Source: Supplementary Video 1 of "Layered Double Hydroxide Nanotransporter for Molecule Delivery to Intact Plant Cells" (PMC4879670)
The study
The authors make very thin layered double hydroxide sheets (Mg-Al-lactate, 0.5-2 nm thick, 30-60 nm wide), bind fluorescent dyes or DNA to them, and test how they interact with living plant cells that still have their walls.

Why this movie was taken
It is a time-lapse recording of tobacco (Nicotiana tabacum) Bright Yellow 2 (BY-2) suspension cells, with intact walls, in medium containing nanosheets conjugated to the green dye FITC. No genetic marker or inhibitor is mentioned for it. It is a single green-channel view, apparently taken on the confocal microscope used in the study (488 nm excitation, 500-550 nm emission). Green reports FITC wherever it is, in the medium or in cells; it does not show whether the dye is still bound to the sheets. No membrane, wall or nuclear stain is mentioned. No clock or scale bar is printed; frame interval, scale and conjugate concentration are not stated for this movie.

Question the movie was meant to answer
How is green fluorescence distributed between the medium and the cells over time, and does this distribution change?

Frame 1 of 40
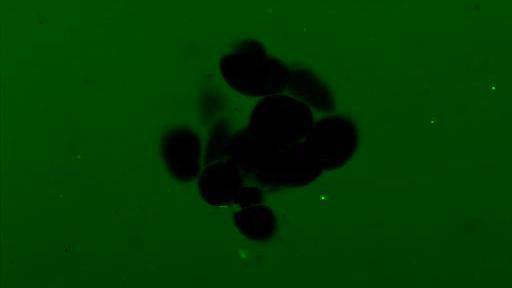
A small cluster of tobacco BY-2 cells, still attached as they usually are after dividing in suspension, sits in medium carrying the FITC-nanosheet conjugate. Each cell has a pectin- and cellulose-rich wall around its plasma membrane, and in BY-2 cells a thin layer of cytoplasm typically surrounds a large acidic vacuole. Wall pores are generally estimated at several nanometres, so a sheet 30-60 nm wide but only 0.5-2 nm thick could perhaps pass edge-on or by bending. Bare sheets are positively charged, but binding FITC is reported to leave the conjugate about neutral (PMC8830088), so charge may draw it to the negative wall only weakly. The experiment asks whether FITC crosses these barriers and where it collects.

At this moment the cells exclude the dye: FITC fills the medium fairly evenly, while the sharply focused cells, including a small one wedged between the lower round and lowest cells, are almost black inside, with no lit cytoplasm or nucleus. The greyer, blurred cells probably lie partly outside the optical plane rather than having taken up dye. FITC reaches some gaps between neighbours, and a short bright streak at the edge of the lower round cell may be early surface binding. Bright specks in the medium are probably aggregated conjugate. Because acidity dims FITC, a dark vacuole alone cannot prove absence of dye, and without a membrane stain the barrier, wall or membrane, remains unresolved.

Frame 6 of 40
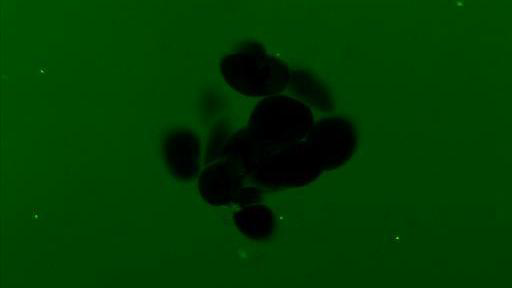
The cells still largely exclude FITC, but the first hint of a change appears. A faint haze now lightens parts of several cells, including the far side of the upper cell, the lower round cell, the small cell wedged beneath it and the crowded centre, while the large round and lowest cells stay almost black. The blurred cells beside the upper cell lighten too, though much of their light probably comes from medium in front of or behind them. The medium stays about as bright, so this could be slow dye entry. Dye above or below these cells could look the same, and no cortical cytoplasm, strands or nucleus stands out to prove uptake.

Most bright specks change position from frame to frame, as freely suspended aggregates would. One near the upper cell's surface shifts slightly and dims over its last frames, so it is held loosely at most. One beside the lowest cell keeps its place once it appears and has probably stuck to the wall or to material on it. The streak at the lower round cell's edge has faded to faint points, which weakens the idea of steadily growing surface binding there.

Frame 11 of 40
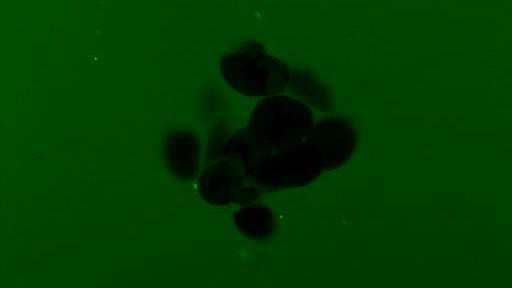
FITC signal is slowly rising inside more cells of the cluster, which makes gradual dye entry more likely. The haze has strengthened on both sides of the upper cell, in the right-hand cell and in the crowded centre, where a small cell beside the lower round one is now outlined. The small wedged cell beneath them brightens fastest, from nearly excluding the dye to about a quarter of the medium's brightness. Even the large round cell is slightly less black. The outlines keep their position and sharpness and the medium is no brighter, so focal drift explains this less well, though light from dye above or below could still contribute.

The response is uneven: the lowest cell stays almost black. Cells may differ in wall or membrane permeability, endocytosis or viability. The upper cell's lighter part meets its darker part at a fairly distinct border, perhaps a cross-wall between daughters or cytoplasm against vacuole.

A bright aggregate has arrived at the lower round cell's wall and is still there a frame later. The speck near the upper cell has gone.

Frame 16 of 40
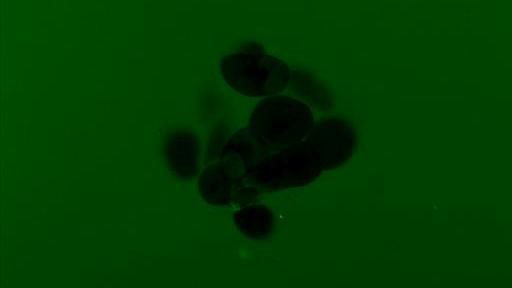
FITC signal keeps building slowly inside the cluster, and more cells now share it, while the medium stays about as bright. This continues to favour gradual dye entry. The small cell beside the lower round one has become a clearly outlined, lighter disc. The large round cell has lightened mainly toward its edge, leaving a darker centre, and the elongated cell is turning faintly mottled.

In the upper cell, haze lies on both sides of an irregular dark patch, and the side that lightened first is still the brighter. The haze fills most of the cell, far more than the thin cytoplasm of a typical BY-2 cell would, so the dark patch is more likely a nucleus with surrounding cytoplasm than a vacuole. A brightness difference that lasts across a sharp border also fits two compartments, perhaps daughters on either side of a cross-wall, though neither is proven. The lowest cell remains nearly black, so entry still differs between cells. The gradual rise does not separate passage through the membrane from endocytosis, or intact conjugate from released dye.

The aggregate at the lower round cell's wall has left, so that contact was brief; the speck beside the lowest cell persists.

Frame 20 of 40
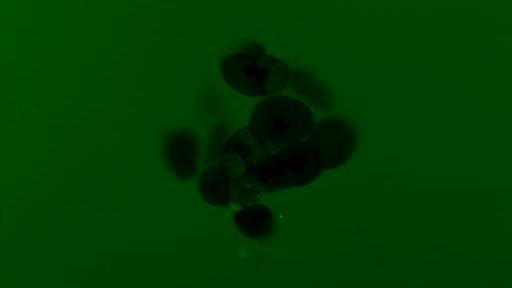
FITC signal keeps rising slowly inside most cells of the cluster while the medium stays about as bright, so gradual entry remains the best reading. The cells' interiors are now more clearly divided: the large round cell is hazy around a smaller dark core, the lower round cell shows the same pattern, and in the upper cell a sharp-edged dark patch separates two smoothly lit regions.

This supports the dark patches as nuclei with their surrounding cytoplasm. In tobacco suspension cells the vacuole is a single continuous compartment that folds around the nucleus (PMC1190192), and here the haze occupies most of the cell volume, as a vacuole would. The haze could therefore be dim dye in the vacuole, or light from dye above and below. Without a compartment marker, this stays open.

The lowest cell remains almost black. A bright aggregate passed through the crevice between it and the lower round cell, then left or moved out of the optical plane, but a fainter deposit remains there. The single speck at the lowest cell's other side persists.

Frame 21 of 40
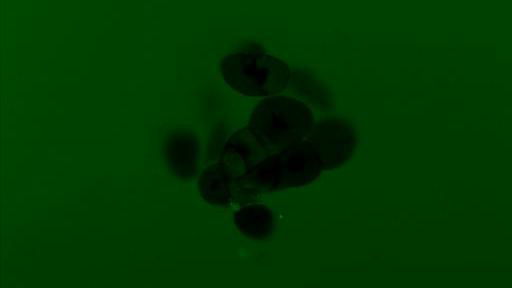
The medium dims abruptly over this single interval, by roughly 6-8%, across the whole field including far from the cells. A change so sudden and uniform is too fast and widespread for uptake, so an imaging or recording step is more likely than a biological one. The cells' interiors change very little, as expected if FITC enters slowly, and the lowest cell still excludes most of the dye. Part of the fall in contrast here therefore comes from the medium, not from the cells.

The elongated cell offers one possible clue. Its dark interior now reads more clearly as two dark cores separated by a slightly lighter band, though the difference is close to compression noise. If it lasts, this may be two daughter cells in a file, each with its own dark core. Together with the single dark patch in the large round and lower round cells, that would fit roughly one nucleus with surrounding cytoplasm per cell. Two vacuole lobes in one cell could look the same.

A small aggregate remains between the lower round and lowest cells, and the speck on the lowest cell's other side persists, so both may be held at the walls.

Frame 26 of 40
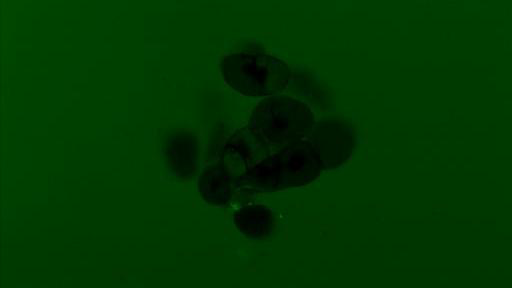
The cells' interiors go on lightening slowly while the medium stays about as bright, so gradual FITC entry remains the best reading. The elongated cell shows this most clearly: its two dark cores now stand apart in a lighter surround, so the pattern I doubted has lasted. That fits two daughter cells, each with its own core, somewhat better, though no cross-wall is resolved.

In the large round cell, the core is more compact, and a faint dark line seems to run from it toward the edge. If real, it may be a cytoplasmic strand from a nucleus suspended in the vacuole, which would put the haze in the vacuole and leave the cytoplasm darker. FITC in an acidic vacuole should be dim, however, so this remains a guess.

The lowest cell remains among the darkest, perhaps slightly lighter at its rim. The aggregates between it and the lower round cell have persisted and now shine brighter, suggesting conjugate is being trapped at the walls there, although a focal shift could contribute.

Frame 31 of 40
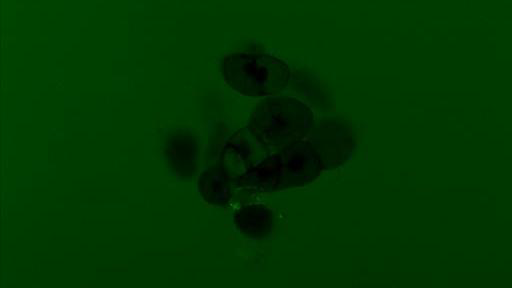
The cells keep gaining FITC signal slowly while the medium stays about as bright, and their internal layout is becoming easier to read. In the elongated cell, a thin, curved dark line now runs between the two cores, faint at first and clearer by the end. This supports two daughter cells, the line probably being their shared cross-wall with the cytoplasm lining it. Both cores remain essentially black although the surrounding haze has reached about 30% of the medium's brightness. A general glow from dye above or below should have veiled them too, so the haze in this cell is probably real internal dye.

The large round cell's core has shrunk to a small, ragged patch with short arms, and a thin dark rim borders it and the upper cell. Together these fit a nucleus, strands and cortical cytoplasm that stay darker than a hazy vacuole; strands radiating from the nuclear region are known in tobacco suspension cells (PMC1190192). Refraction could also darken a rim, and acid quenching still makes bright vacuolar FITC unexpected.

The lowest cell has lightened a little but still excludes most dye. Specks dot more of the outline of the small wedged cell above it, suggesting conjugate is collecting on that cell's wall, while its interior has lightened to roughly two thirds of the medium's brightness. The lone speck on the lowest cell's other side persists.

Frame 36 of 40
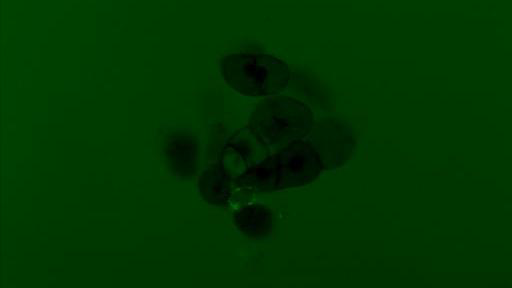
The conjugate is collecting around the small cell wedged between the lower round, elongated and lowest cells, where scattered specks now join into a nearly complete ring. Its interior has climbed to about three quarters of the medium's brightness. Because this cell began the movie as dark as its neighbours and filled gradually, an empty wall remnant open to the dye from the start does not fit. It may be a small living cell that takes up FITC faster, or a cell whose membrane has become leaky; there is no viability marker to decide.

The other cells now diverge. The large round, lower round and right-hand cells and the crowded centre still gain FITC, and the lowest, still the darkest overall, creeps upward too. The left and elongated cells have nearly levelled off well below the medium. The dark line between the elongated cell's cores is straighter and more distinct, strengthening the case for two daughters.

In the upper cell, thin dark lines run from the two-lobed patch toward opposite edges, and its two sides are becoming more alike as the first-lit side stops gaining. Their long-lasting difference favours a cross-wall with a nucleus on each side over strands crossing one vacuole, but does not prove it.

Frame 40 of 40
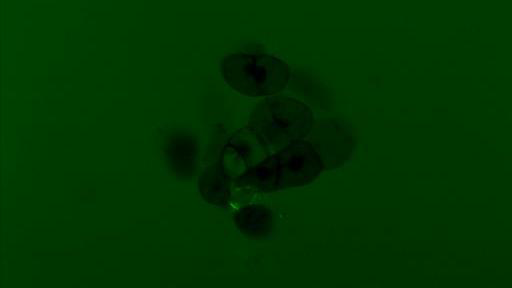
The cells do not finish together. The left and upper cells have levelled off, at about 40% and 55-60% of the medium's brightness, and the small pale cell beside the lower round one gains little more, while the right-hand and lowest cells are still slowly brightening. Part of this is relative, because the medium itself is fading slightly. The lowest cell remains the darkest at roughly a quarter, so it is late rather than closed to the dye. The small wedged cell, the pale cell and the crowded centre come closest to the medium, at about 75-85%. No cell interior clearly exceeds it, so no net concentration is visible. Slow, limited entry remains the best reading, though dim signal in acidic compartments may hide some dye.

The conjugate around the small wedged cell is redistributing. Its ring is less complete, with specks near the lowest cell fading, while the deposit where the lower round and lowest cells meet brightens sharply, nearly doubling over these frames. Aggregates are probably shifting on sticky wall material or becoming trapped in that crevice.

The elongated cell's dividing line and black cores, and the upper cell's dark patch with its lines, persist, which supports real internal structures, but not whether they are nuclei, strands or cross-walls.

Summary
BY-2 cells meet the FITC-nanosheet conjugate through a cellulose-pectin wall, then a plasma membrane; inside, a large acidic vacuole can dim FITC. At frame 1 the sharply focused cells excluded the dye and were almost black. A faint haze appeared in several by frame 6 and spread to most by frames 16-20. By frames 21-31 dark cores, lines and rims stood out against it. By the end the left, upper and elongated cells had nearly levelled off, while the right-hand and lowest cells were still brightening. The lowest cell lightened latest and least, to about a quarter of the medium's brightness.

The medium dimmed by about 16-18% overall. Much of this fell in one abrupt, field-wide step between frames 20 and 21, which points to imaging or recording; bleaching, settling or conjugate loss could explain the slow remainder. Because the interiors brightened meanwhile, slow, limited entry remains the best reading. Freely moving aggregates became scarce after about frame 14, while others built up around the small wedged cell and in the crevice beside it, most strongly after frame 36. Real times are unknown because no frame interval is given.

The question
The movie answers this partly. The distribution clearly changes: FITC begins almost entirely in the medium (frame 1), then appears inside most cells (frames 11, 21 and 31). By frame 40 most interiors read about a quarter to two thirds of the medium's brightness, and the small wedged cell, the pale cell and the crowded centre about 75-85%. No interior clearly exceeds the medium, although acidity could hide dye.

The compartment, entry route and state of the dye are unresolved. Out-of-plane light may contribute, especially in the blurred cells, but cannot explain everything: the elongated cell's two cores stay black to the end while the haze around them rises. Without a free-FITC control in this movie, nanosheet-dependent delivery cannot be shown. In later work on BY-2 cells, free FITC stayed outside while the conjugate brought it into cells (PMC8830088).

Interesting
1. The haze may be vacuolar. It fills most of the cell volume around dark cores and lines (frames 31-40), resembling the continuous vacuole, nuclear pouch and strands of tobacco suspension cells (PMC1190192). This differs from the nuclear FITC reported within 15 minutes for a similar conjugate (PMC8830088). In onion epidermis, anion transporters pump fluorescein into the vacuole (PMC6963288), so released dye is possible. Confidence is moderate for dark nuclei, low to moderate for vacuolar dye. Test with tonoplast and nuclear markers, free FITC, probenecid, a pH-insensitive dye and separately labelled sheets.

2. Uptake differs between neighbours. The lowest cell lags while the small wedged cell, equally dark at the start, fills to about 85% of the medium. The small pale cell, possibly a vacuole lobe of the central cell instead, fills similarly. This could reflect wall permeability, endocytosis, membrane leak or viability. I am fairly sure of the difference, but not its cause; depth contributes. Test with z-stacks, propidium iodide and endocytosis inhibitors.

3. Aggregates favour the wedged cell's surface and its crevice (frames 26-40). Exposed pectin or a dying cell might bind conjugate, or the crevice may simply trap it; the FITC conjugate is reported as about neutral, which weakens simple charge attraction. Confidence is moderate for retention, low for cause. Test with viability dye, pectinase and inert particles.

